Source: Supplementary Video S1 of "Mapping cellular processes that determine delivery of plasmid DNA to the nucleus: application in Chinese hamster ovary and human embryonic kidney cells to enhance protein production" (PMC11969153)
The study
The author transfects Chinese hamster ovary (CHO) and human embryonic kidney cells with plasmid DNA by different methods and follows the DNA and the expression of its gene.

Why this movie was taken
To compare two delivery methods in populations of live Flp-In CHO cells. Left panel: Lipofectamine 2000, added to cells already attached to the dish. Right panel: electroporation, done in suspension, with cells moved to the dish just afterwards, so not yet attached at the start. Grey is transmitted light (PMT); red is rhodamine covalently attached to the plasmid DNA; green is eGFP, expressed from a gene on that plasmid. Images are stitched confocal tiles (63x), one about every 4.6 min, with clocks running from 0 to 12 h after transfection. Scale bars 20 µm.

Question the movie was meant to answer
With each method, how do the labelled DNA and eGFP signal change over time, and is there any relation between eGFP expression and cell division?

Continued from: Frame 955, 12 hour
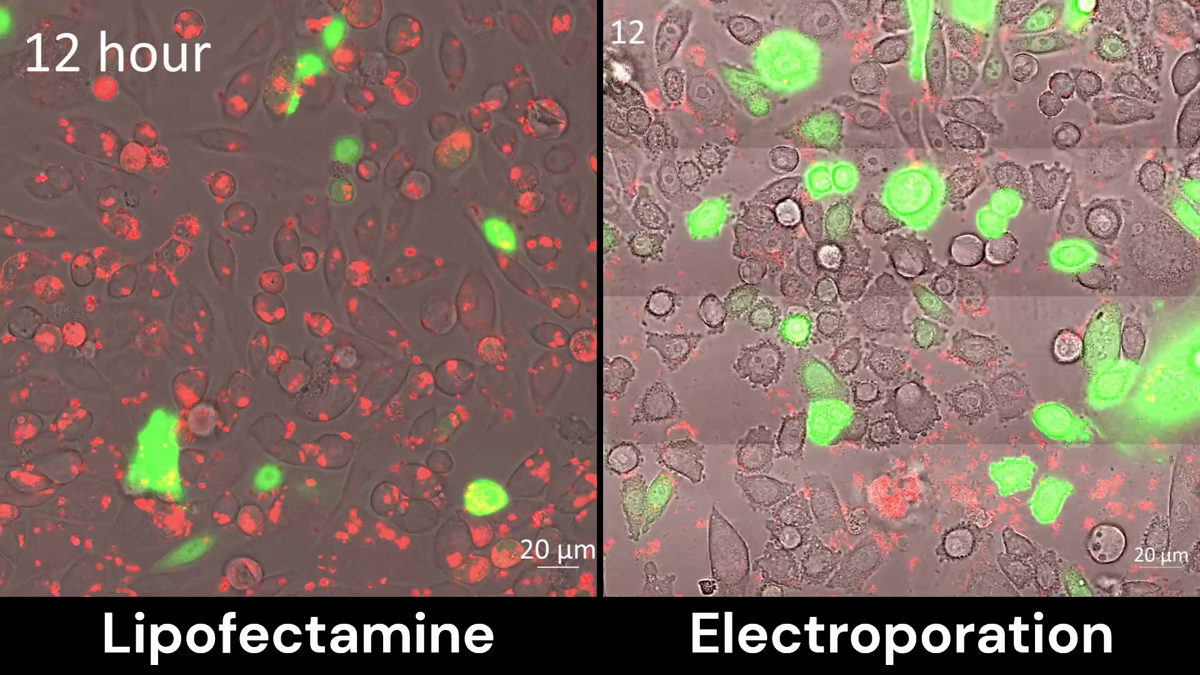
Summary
Both populations express eGFP only if plasmid crosses the cytoplasm and enters the nucleus, and their kinetics suggest different routes. Electroporated cells start round, many with DNA at their edges. One is faintly eGFP-positive about 20 min into the recording, and about ten express by 2 h. Most strong expressers are established by 3 h. A second, fainter set appears from about 7 h, several of them daughters of dark cells that divided at 3-5.4 h. Meanwhile the cells attach, spread and divide; daughters of expressers keep their parents' bright or dim state, whereas daughters of dark cells may stay dark or switch on hours later.

Lipofected cells are already attached and carry DNA complexes in increasing view over hours. The first faint eGFP appears near 3 h, about four cells express by 6 h, and roughly eight to ten by 12 h. This delay fits known endocytosis and slow endosomal escape, and also a wait for mitosis; DNA entry into nuclei is not resolved. Most DNA-loaded lipofected cells remain dark, so binding or uptake is not the only barrier. Focal shifts cause the abrupt DNA rises near 2, 5.5 and 8 h and make several eGFP changes unreliable.

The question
The movie answers partly. With electroporation, cell-associated DNA is present at 0 h and eGFP rises early (within 2-3 h). With Lipofectamine, visible DNA increases and eGFP follows later (3-12 h). Focus changes prevent reliable measurement of DNA amounts.

For electroporation, division during the recording is not required for early expression: cells brighten without dividing by 2-3 h, and bright cells divide afterwards (about 3, 6-8 and 9 h). Late expression often follows division: both daughters of a dark cell that cleaved at 5.4 h switch on about 2.5 h later, and at least three daughters of two dark cells that divided soon after 3 h are positive by 8 h. Division does not guarantee expression, since a pair born dark near 8 h is still dark at 12 h, and one large late expresser shows no division.

For Lipofectamine, the first expresser is a daughter of a mitosis at about 25 min, and a daughter of a dark cell that divided near 4 h turns positive before 8 h. Another early expresser probably has the same history. This order matches work in HeLa and U2OS cells, where reagent-delivered plasmid was expressed only after mitosis [PMC8776997]. Other expressers brighten without visible division, with earlier mitoses possibly missed. Since many cells divide in 12 h, these sequences support a link but do not prove one.

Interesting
First, both daughters of a dark electroporated cell switch on nearly together. Plasmid may have entered both nuclei as their envelopes re-formed, or late activation may be coincidental. Confidence is moderate for the order, low for the cause. Blocking mitotic entry after the pulse, with a nuclear-envelope marker and DNA tracking, would separate these.

Second, a very large electroporated cell expresses strongly from 3 h and spreads widely. Pulse-induced fusion, polyploidy or easier permeabilisation of large cells could explain it. Confidence is low, as this is essentially one cell. Mixing two differently labelled populations before the pulse, then staining DNA, would separate these possibilities.

Third, lipofected cells' DNA looks scattered at 9 h but more clustered over cell bodies at 12 h. Cells may be collecting complexes from the dish and concentrating them in endosomes or lysosomes. Confidence is low to moderate because focus changes. Confocal stacks with Rab7 or LAMP1 markers and quenching of extracellular rhodamine would test it.

Fourth, one blebbing lipofected cell rounds up and fills almost evenly with rhodamine by 11 h. Failing membranes may release endosomal label, or degraded DNA may free its dye. Death is likely; the mechanism is a guess. Annexin V, a viability dye and galectin-3 (endosome rupture) imaging would show the order of events.

